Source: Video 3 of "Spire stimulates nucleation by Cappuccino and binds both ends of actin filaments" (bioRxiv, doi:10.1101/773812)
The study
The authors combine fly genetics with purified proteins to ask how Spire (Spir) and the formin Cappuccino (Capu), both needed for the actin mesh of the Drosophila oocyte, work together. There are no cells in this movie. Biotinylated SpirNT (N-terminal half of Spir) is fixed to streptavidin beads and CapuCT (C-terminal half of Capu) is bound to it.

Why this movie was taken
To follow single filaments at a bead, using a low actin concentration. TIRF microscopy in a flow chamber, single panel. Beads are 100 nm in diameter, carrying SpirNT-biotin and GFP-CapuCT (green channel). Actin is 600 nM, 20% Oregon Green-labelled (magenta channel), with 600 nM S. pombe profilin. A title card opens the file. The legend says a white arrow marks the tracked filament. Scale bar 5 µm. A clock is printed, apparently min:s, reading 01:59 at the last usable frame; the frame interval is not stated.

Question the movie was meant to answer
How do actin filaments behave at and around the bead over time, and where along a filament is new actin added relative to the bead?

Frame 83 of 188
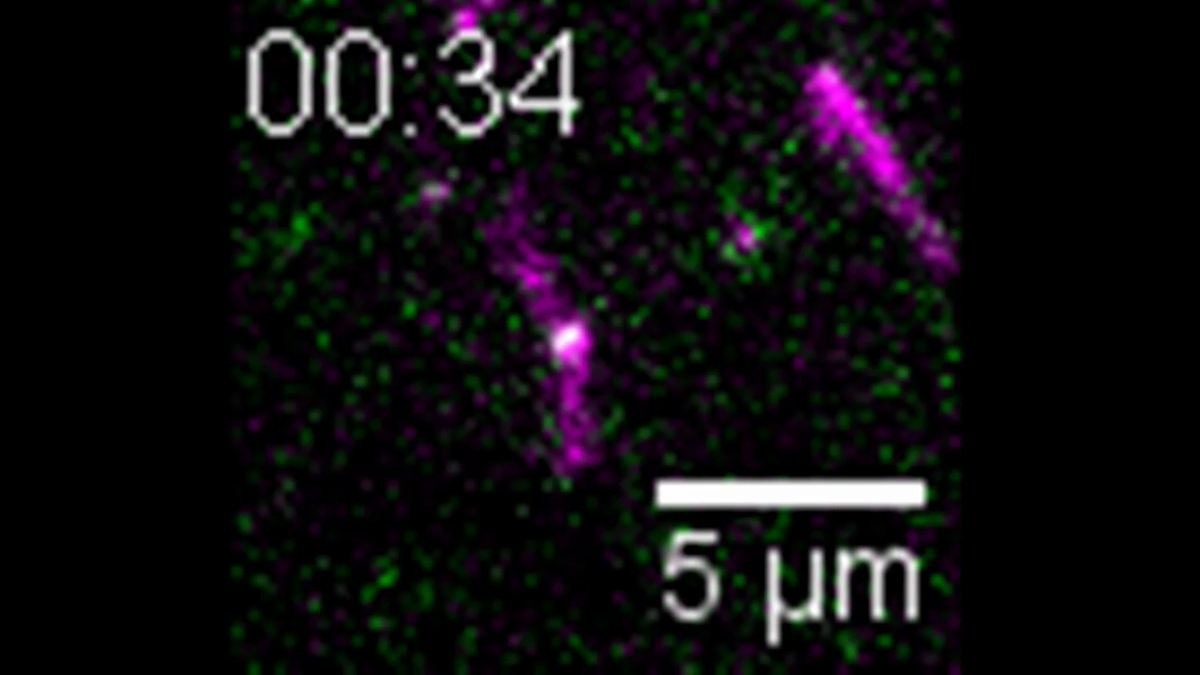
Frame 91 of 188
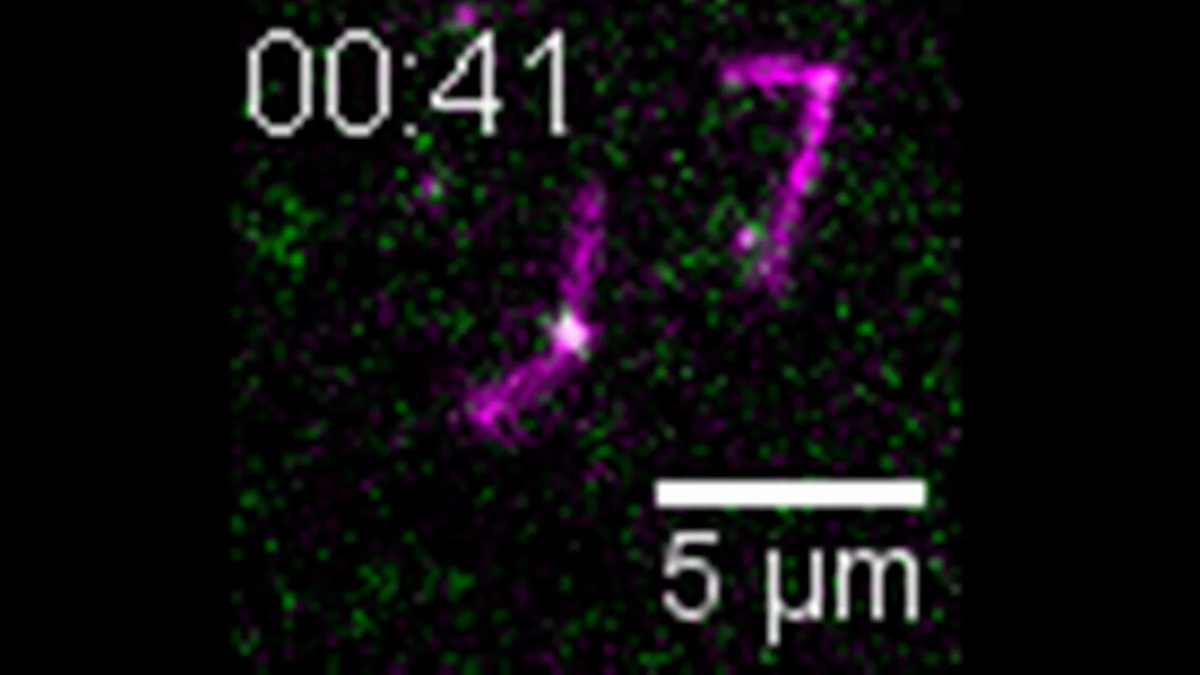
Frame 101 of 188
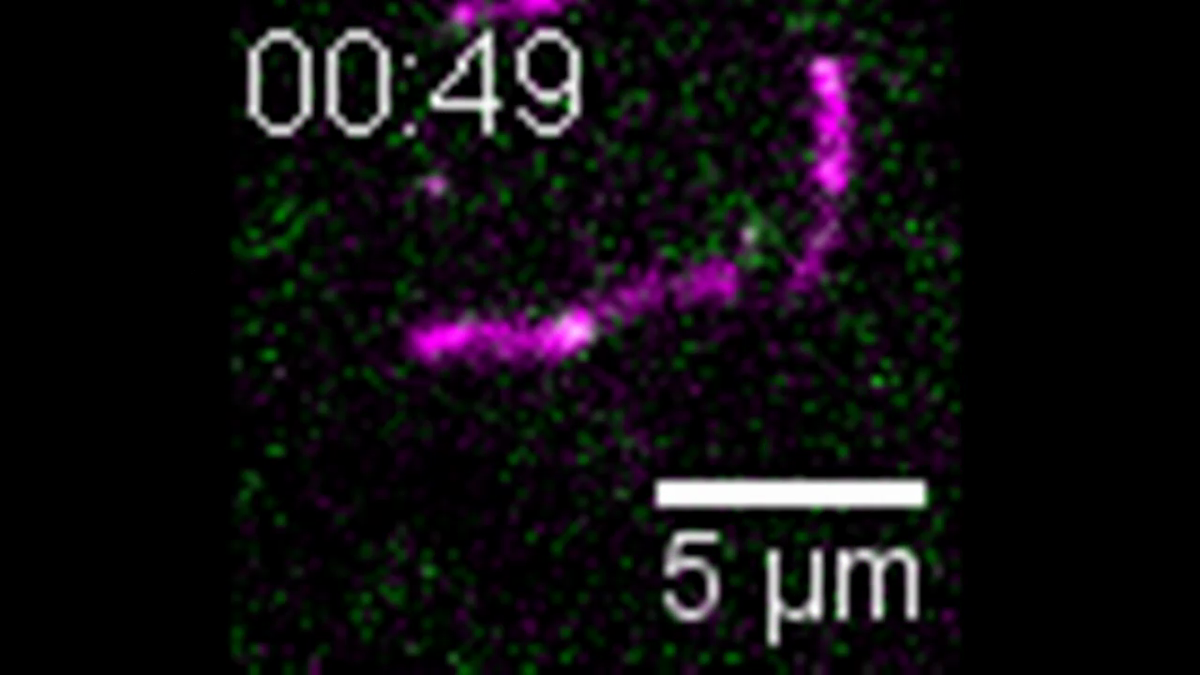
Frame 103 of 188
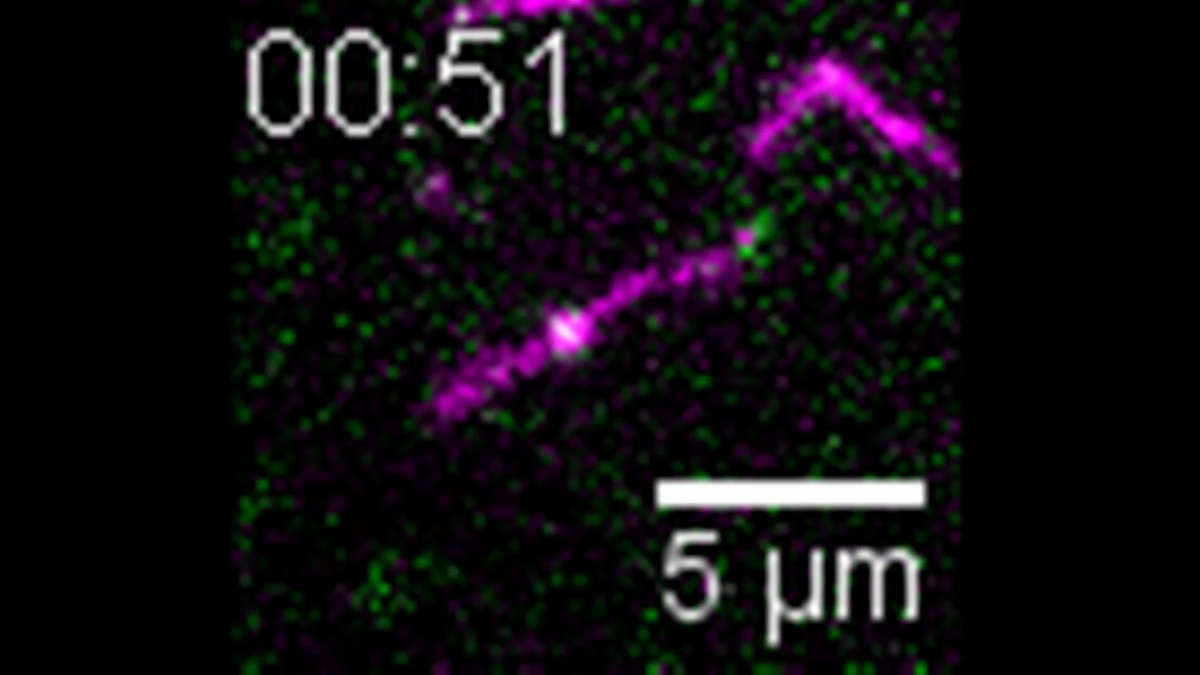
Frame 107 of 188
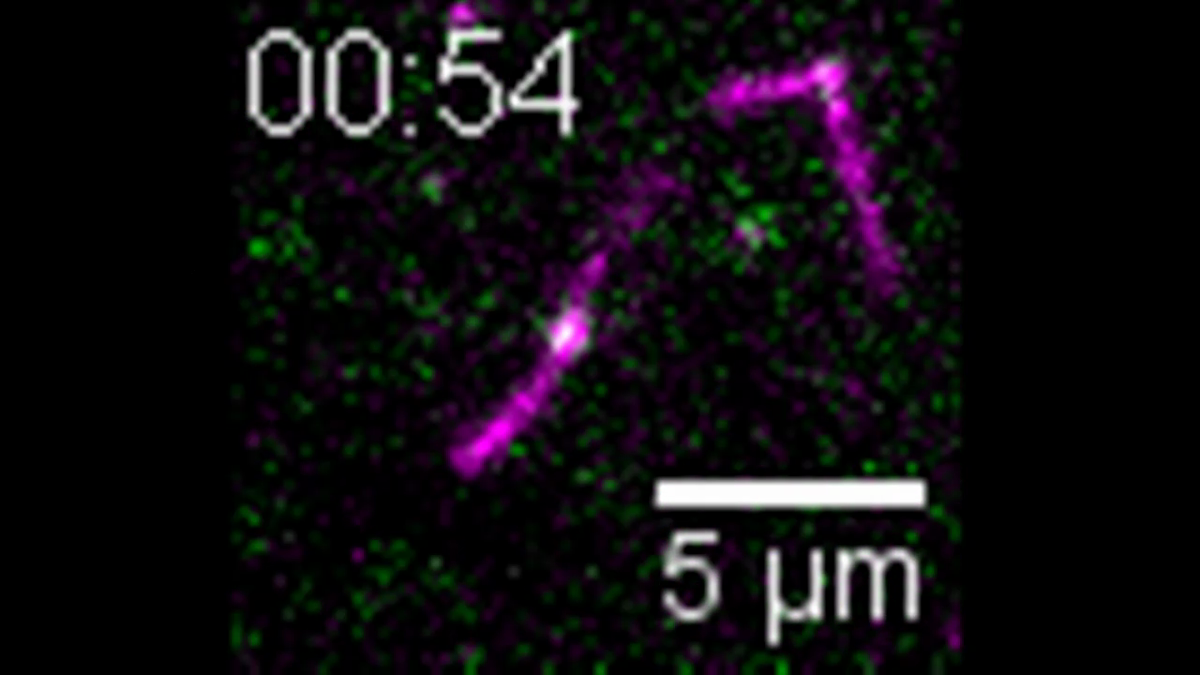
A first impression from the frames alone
A freely swinging filament stays near 4.1 µm for about a minute while bead-bound filaments in the same chamber grow. Seen: the long arm reads about 3.6-4.3 µm from 00:31 to 01:39, with no trend after 00:34. It pivots freely through wide angles, and its tip swings past the CapuCT spot without lasting attachment. Over the same interval the free bead-bound filament lengthens by more than 2 µm. The short arm on the same hinge goes from about 1-2 µm to about 2.7 µm. Known: with profilin, actin adds almost only at barbed ends. Inference: the long arm's free end is not an actively growing barbed end. It may be a pointed end, with the barbed end held and blocked at the hinge, or a barbed end capped by Spir released from a bead. If the barbed end is at the hinge, SpirNT/CapuCT sites can hold filaments in either polarity, with growth on or off accordingly. The notes record the lack of growth but do not follow up this contrast.

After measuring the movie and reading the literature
A captured actin filament that stops growing
One roughly 4 µm actin filament lands with one end on a small Spire/Cappuccino spot and does not grow for over a minute while neighbouring filaments do, most likely because its growing end was caught and capped, as the authors report elsewhere in the paper, although which end was caught was not marked in this movie.

What cannot be tested comes first: no two-colour actin was used here, so which end of the filament is held is unmarked, and the event is a single filament at a single spot.

With profilin present, actin adds almost only at barbed ends, so a filament that stops growing beside growing neighbours is informative. The first reader noticed one hinged near the top of the field, and the pixels bear it out. From 30 to 100 s the long arm averages 3.99 µm (38 frames) with no growth at any of three thresholds. In the 14 frames where the two arms are well apart its slope is -0.0047±0.0037 µm/s, while the short arm on the same hinge grows at 0.0141±0.0036. The tracked bead arm grows at 0.042 µm/s. The slight loss may be bleaching or slow shortening.

Two things were missed. The long arm is not born there: for 28 s the hinge carries only a short growing filament, then a nearly full-length one appears within two real frames, far too fast for polymerisation. It landed from solution. And it carries its own landmark, a step in brightness about 2.0 µm from the hinge that stays put (33 of 35 frames; 11-13 of 14 clean frames in five analysis windows). So one filament occupies the site and no insertion at the hinge is detectable.

The inner half is the brighter one in 14 of 14 clean frames. The authors' rule would then place the barbed end at the hinge. But that rule fails for the short arm at the same hinge, which grows yet has a brighter tip in only 4 of 14 frames; and the inner half is also wider and does not bleach, as a second filament lying alongside would be. The polarity therefore rests on the authors' two-colour result that only barbed ends are captured and that captured filaments do not measurably grow, not on this movie. I put barbed-end capture and capping at about 0.7; a capped free end or a filament broken at the hinge remain possible.

A second case is in the same movie: the main bead's upper arm stops at 4.00 µm once its tip fixes at a surface spot at about 60 s. Videos 8 and 9 show the authors' own cases.

The phenomenon is in the paper (Fig. 4), Fig. 1B draws both modes of binding on one bead, and Montaville et al. showed arrest by Spire in solution. What is left is one compact, unlabelled example of a growing and a stalled filament at one spot.

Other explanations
(a) Pointed end held at the hinge and free barbed end capped, for example by Spir released from a bead: about 0.12. Fits no growth; the failed brightness rule leaves it open. Against: the source saw only barbed ends captured, and neighbouring arms in the same solution grow. 
(b) One filament held by its side or broken at the hinge, short arm the growing barbed end and long arm the static pointed side: about 0.10. Against an intact one: a short growing filament sat there before the arrival, and the end-to-end angle ranges from 3 to 125 degrees, too sharp for about 10 µm persistence length (established knowledge). A broken filament is not excluded. 
(c) Growth hidden above the TIRF field: about 0.03. Against: stable end at many angles in 38 frames and a stable step. 
(d) Different filaments at different times within 33-100 s: about 0.02. Against: the fixed step. 
(e) Non-specific sticking of a barbed end: about 0.03. Against: KIND/CapuCT beads bind neither end (Fig. S1F).

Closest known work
10.1101/773812 (source, opened): the nearest. Same proteins, same captured-and-stalled behaviour, polarity shown with two colours. Left as new: only this unlabelled example of a growing and a stalled arm at one spot. PMC3934834 (Montaville et al. 2014, opened): human Nt-Spire in solution caps barbed ends (K 3.8 nM, dissociation 0.0101 per s) and arrests single filaments, including formin-bound ends; differs in having no beads and no retained neighbour. PMC3934830 (synopsis, not opened). Searches gave nothing closer.

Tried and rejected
Brightness as a polarity marker at this hinge: rejected because the growing short arm fails the same test (4 of 14). An earlier reading that both halves of the long arm dim alike did not survive the clean-frame test: only the outer half dims. Tracing after 101 s (cut by the field edge). A later third arm on the main bead as another capture (traces jumped between filaments). Scoring Video 2 (too crowded). Short-arm traces that ran onto other filaments were dropped by eye; the angle-selected set gives the same sign of growth.

